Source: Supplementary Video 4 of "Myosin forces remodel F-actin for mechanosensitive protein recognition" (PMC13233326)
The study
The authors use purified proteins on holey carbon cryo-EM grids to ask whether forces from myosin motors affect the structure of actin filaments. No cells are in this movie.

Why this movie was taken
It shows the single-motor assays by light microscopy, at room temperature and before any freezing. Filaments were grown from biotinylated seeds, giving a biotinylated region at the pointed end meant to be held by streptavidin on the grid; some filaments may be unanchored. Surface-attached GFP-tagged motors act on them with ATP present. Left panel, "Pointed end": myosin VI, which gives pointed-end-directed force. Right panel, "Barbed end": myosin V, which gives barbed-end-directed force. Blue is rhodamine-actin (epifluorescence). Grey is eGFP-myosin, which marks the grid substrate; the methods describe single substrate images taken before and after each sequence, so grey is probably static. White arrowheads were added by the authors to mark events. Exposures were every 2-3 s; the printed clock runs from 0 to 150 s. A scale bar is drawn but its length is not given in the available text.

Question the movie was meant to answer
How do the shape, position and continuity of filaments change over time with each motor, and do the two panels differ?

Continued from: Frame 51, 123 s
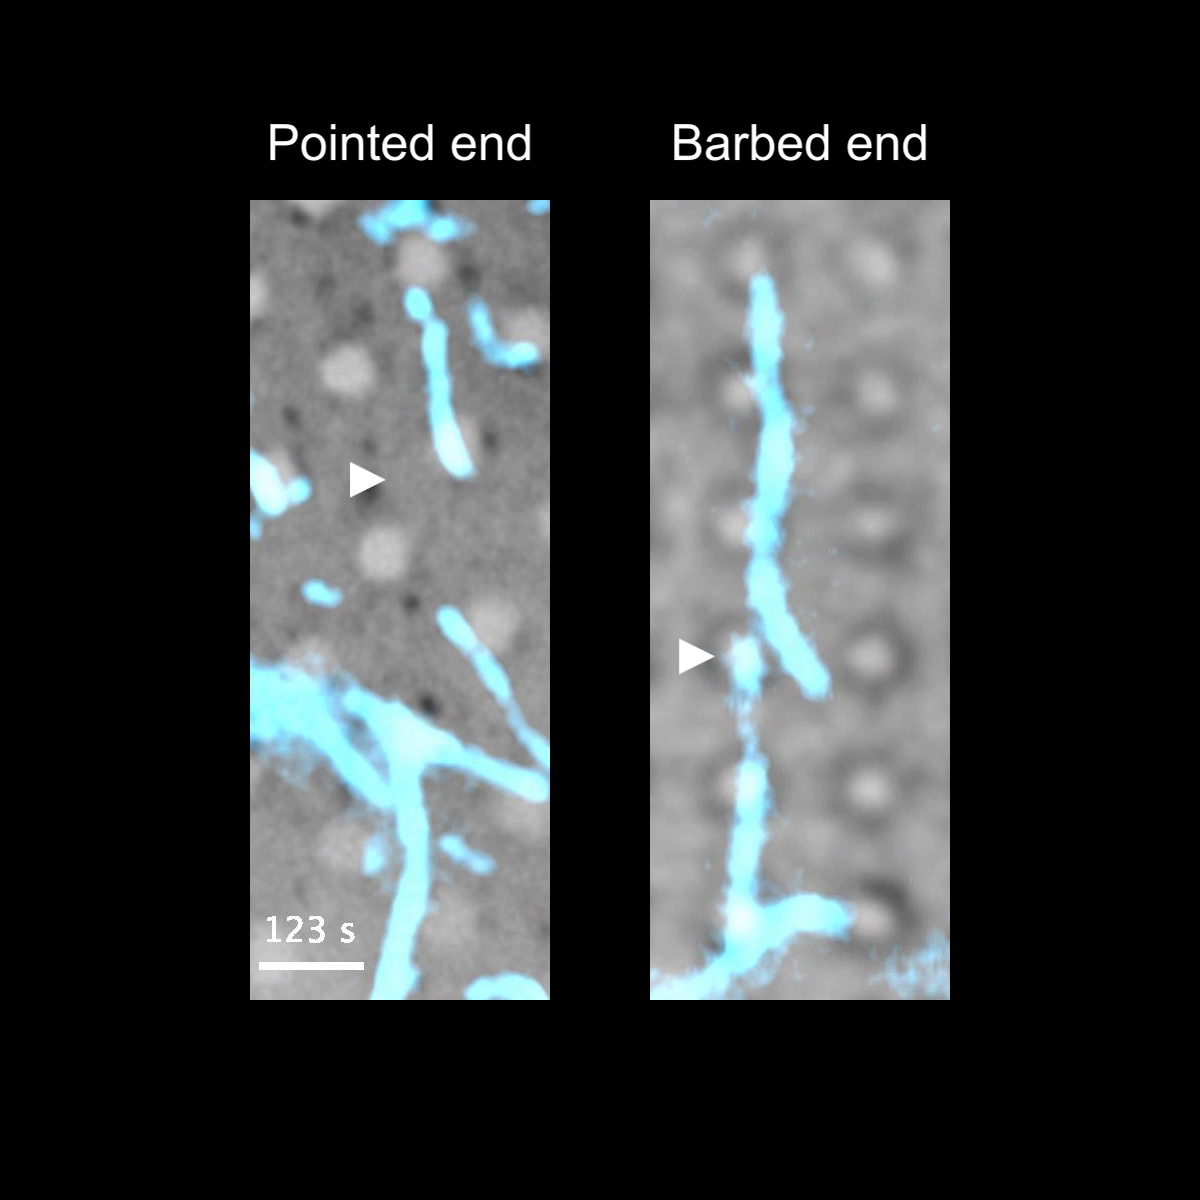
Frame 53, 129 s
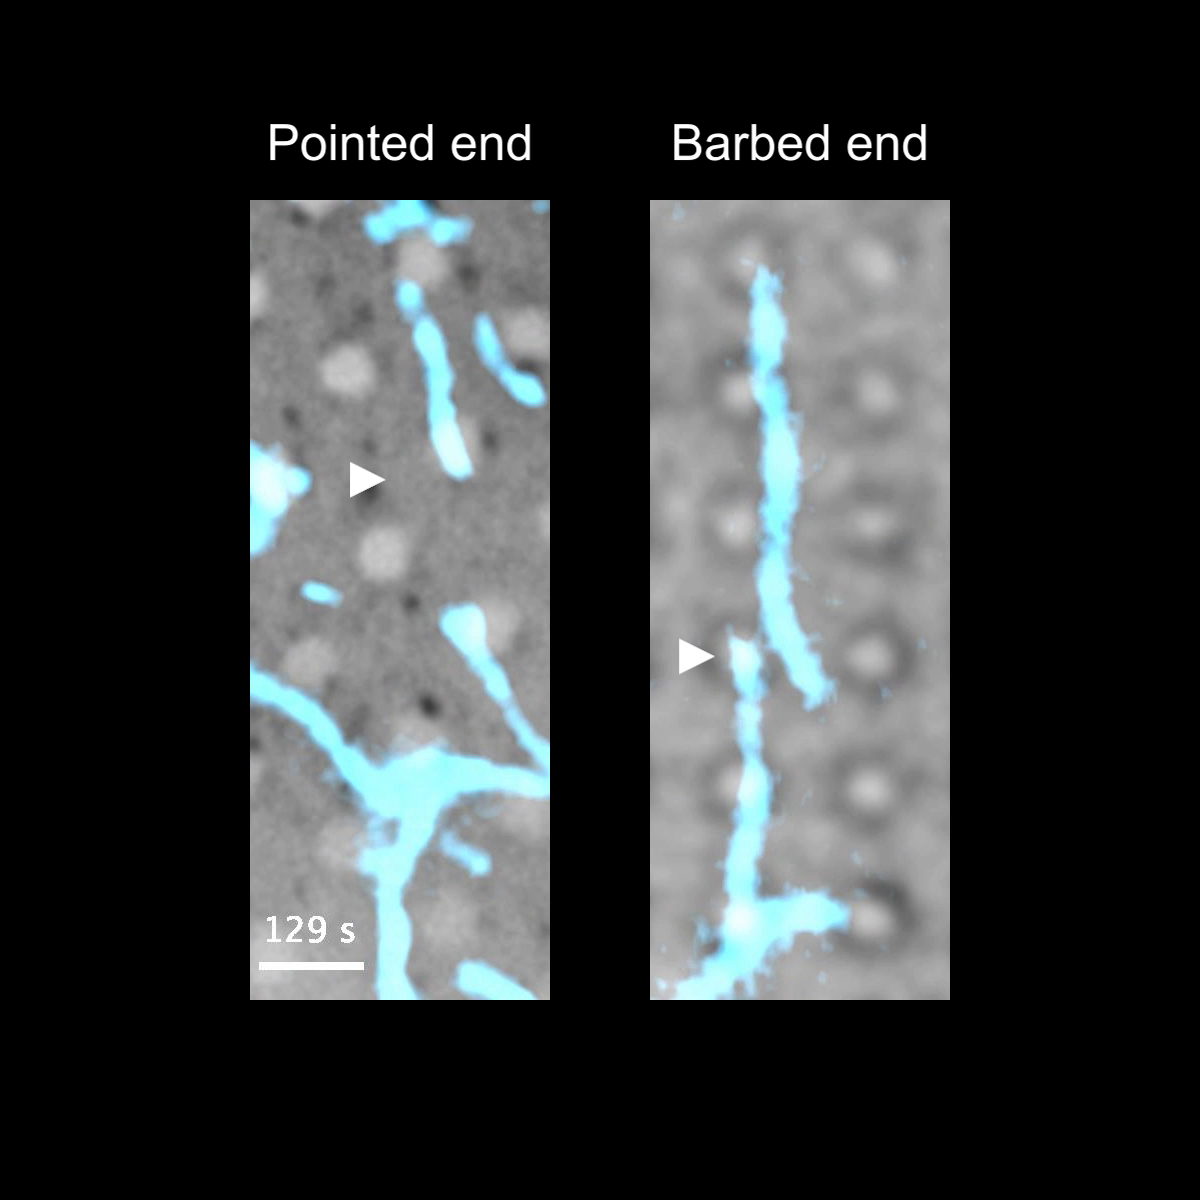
The crossing actin now gives way beside the cut myosin VI filament's lower piece. The short arm that has projected above the crossing since the start is still there at 126 s but gone at 129 s, when the junction has shifted toward the lower piece. This arm belongs to the crossing filament and has probably let go and swung down, perhaps dragged by the sliding piece, although motors acting on the arm itself could do the same. The lower piece's shaft swings sideways and kinks beside a small filament it previously cleared, still as a loose load. The upper piece's free end stays still, so it shows no further sign of loading. Its small end fragment only tilts, with the gap no wider and perhaps bridged, which weakens the second cut I suggested at 123 s.

The myosin V stub is now joined to the lower segment by a stronger, continuous signal. The persistent gap I reported at 99 s was therefore probably weak signal, leaving the bend beside the arrowhead as the likely rupture site. The upper strand remains separate and nearly still, as expected for a piece relieved of compression.

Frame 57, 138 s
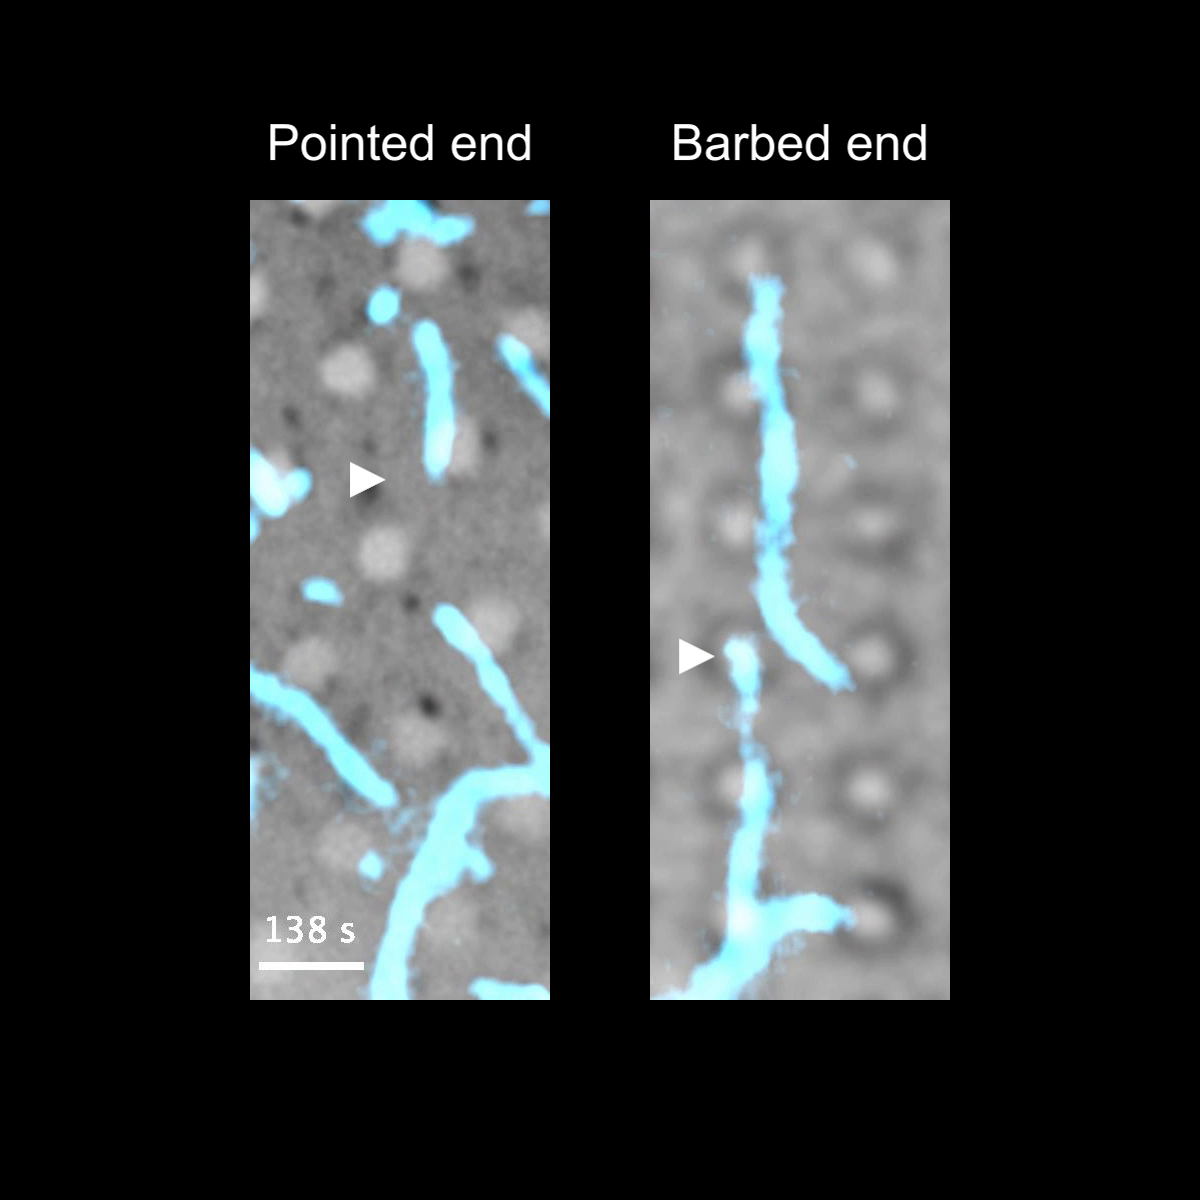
The upper piece of the cut myosin VI filament now separates from its small end fragment, so the second break I doubted at 129 s looks real. The gap opens by 132 s and persists as the fragment shifts sideways, while the main piece keeps its near end in place and swings its free end. Since the fragment moves and the main piece does not glide off, pulling against a rigid anchor is not a convincing cause; parting of two overlapping filaments remains possible.

The crossing actin has come apart: one side filament loses contact with the junction by 135 s with its tip almost stationary. The lower piece and the remaining arm now form one smooth curve, probably because the arm that swung down lies along the lower piece, so the cut end can no longer be followed.

The myosin V upper strand flips its tip outward by 135 s and holds it there at 138 s, much as it did at 117-120 s. The tip thus seems to move between two preferred positions, perhaps by gaining and losing a surface contact, rather than being pushed steadily. The link below the stub thins once more but keeps a faint bridge, so it is not shown to be severed.

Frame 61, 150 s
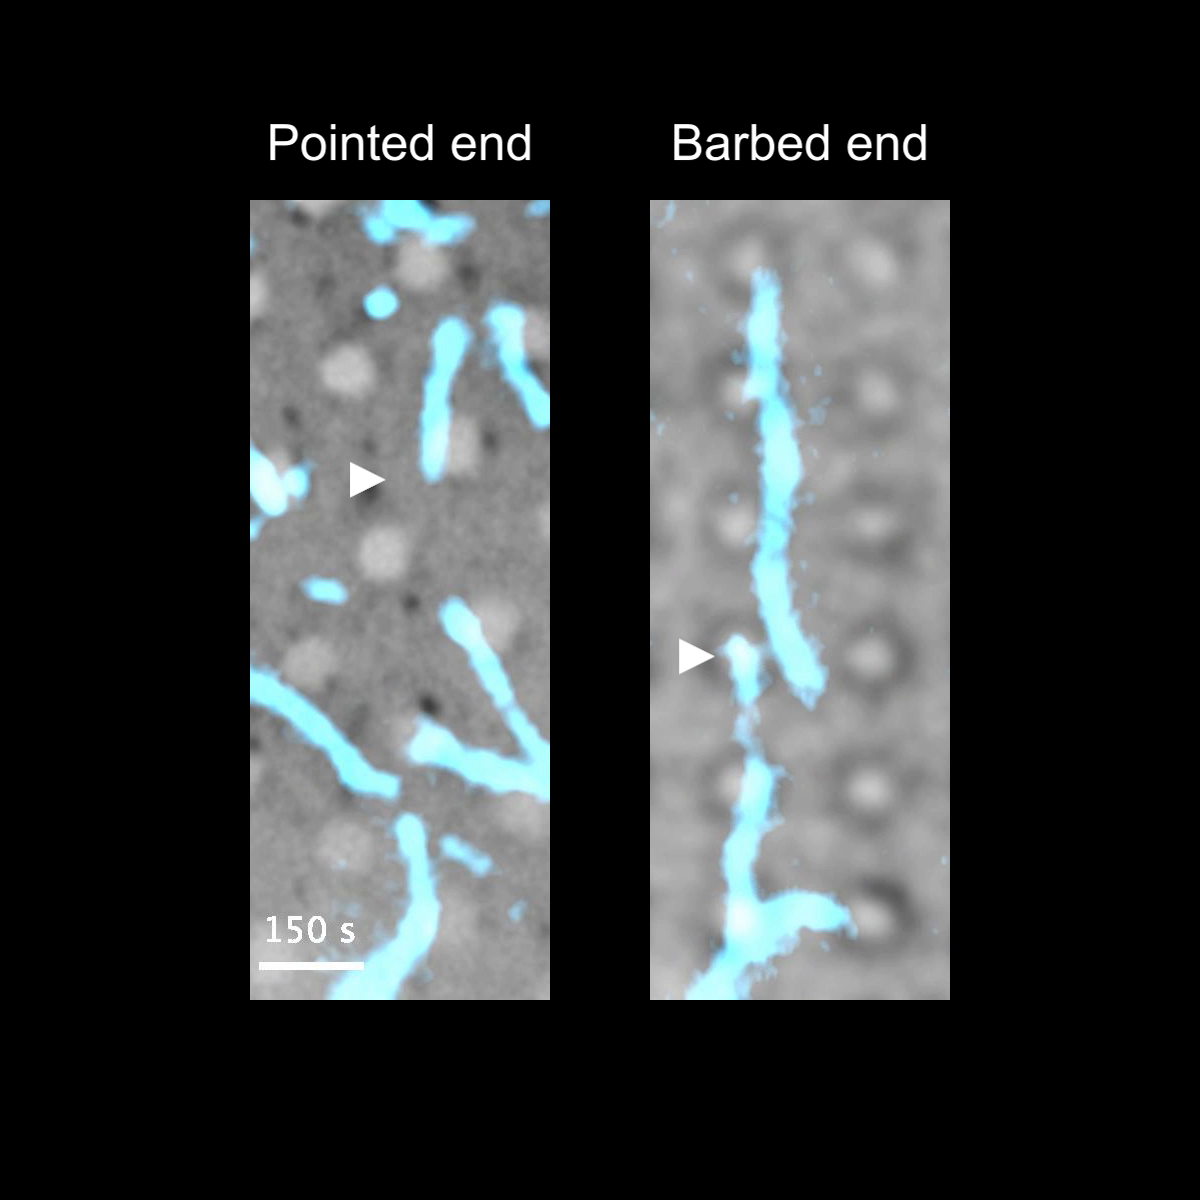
The cut myosin VI filament's lower piece comes free of the crossing actin. The smooth curve holds until 144 s, then by 147 s it has separated: the arm swings out nearly straight and the lower piece shows its own end. The released arm extends beyond the former bend, so it was probably folded along the lower piece, although breakage at the bend is possible. The cut end has continued in its original direction, about three scale-bar lengths from where it formed at 84 s, at a pace similar to or slightly below that just after the break. The lower piece then bows and clears a small side filament by 150 s, as expected for a flexible, untensioned load.

The upper piece now pivots about its cut end while its other end swings across, so it is no longer held there; any surviving anchor probably stayed with the nearly stationary end fragment.

The myosin V strand's tip stays out until 144 s, swings in by 147 s and slightly out again, favouring fluctuation between contacts over steady push. Overall, the myosin VI filament parted while straight, and the myosin V filament came apart after buckling.

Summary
Surface-fixed myosins move actin opposite to their walking direction. Against a pointed-end anchor, myosin VI should stretch a filament and myosin V should compress it.

The myosin VI filament stayed nearly straight. It slid lengthwise by about 4% of its length up to 24 s, then both ends stood still for almost a minute, as if slack had run out. It thinned at 81 s and parted at 84 s. The lower piece at once moved away at a constant pace, about 0.05 scale-bar lengths per second, and went on for the next minute, sometimes bending, as expected for motor transport without an opposing anchor. The upper piece pivoted, separated from a small end fragment around 132 s and later swung free at that end.

The myosin V filament began bent. Its lower bend deepened into a hook by 9 s and an elbow by 24 s. At 45 s the upper bend straightened while the hook collapsed into a hairpin, resolved by 51 s. By 96 s the hairpin was lost; the upper strand then stayed unfolded to 150 s, suggesting rupture near the bend, probably on the lower arm.

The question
The movie answers this partly. The shapes differ clearly: the filament with myosin VI is nearly straight until it parts (0, 24 and 84 s), whereas the one with myosin V buckles and folds (24 and 51 s). Continuity is eventually lost in both, most securely with myosin VI because the pieces move apart (84-96 s); the myosin V rupture is less certain because dimming coincided with it (93-96 s). The faint link below the myosin V hook came and went repeatedly and is not shown to be cut. Position differs too: the myosin VI lower piece travels about three scale-bar lengths, while the myosin V pieces mostly stay put. Tension and compression fit, and the stall followed by release at the cut supports a holding point with myosin VI. Polarity, anchorage and force are not visible, and one filament per motor cannot establish a general difference. In the study's dual-motor movie, a bent filament without ATP kept its shape and showed no clear break for 136 s, which suggests that bending and imaging need not break actin, but it is not a matched control and cannot exclude photodamage here.

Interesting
1. Two buckles became one between 42 and 45 s. A pinning contact may have let go, moving stored length into the hook. I am confident of the shape change, less of its cause. Faster imaging with single motors visible during the sequence could test it.

2. The hairpin lasted about 45 s before it was lost. Sharp bending alone may not cut actin promptly; extra load, accumulated damage or light may be needed. I am moderately sure it persisted, but blur hides the true curvature. In other work, actin buckled by myosin breaks at a critical curvature (PMC3545444). Compare rupture times across bend radii, light doses and ATP-free controls.

3. The upper myosin VI piece keeps roughly the same length from 123 to 150 s. Its exposed ends may lose subunits slowly, or some stabilisation may protect them. I am moderately confident that there is no large loss, but the interval is short and small changes are unresolved. Track lengths with labelled polarity, varying free actin and any stabiliser.

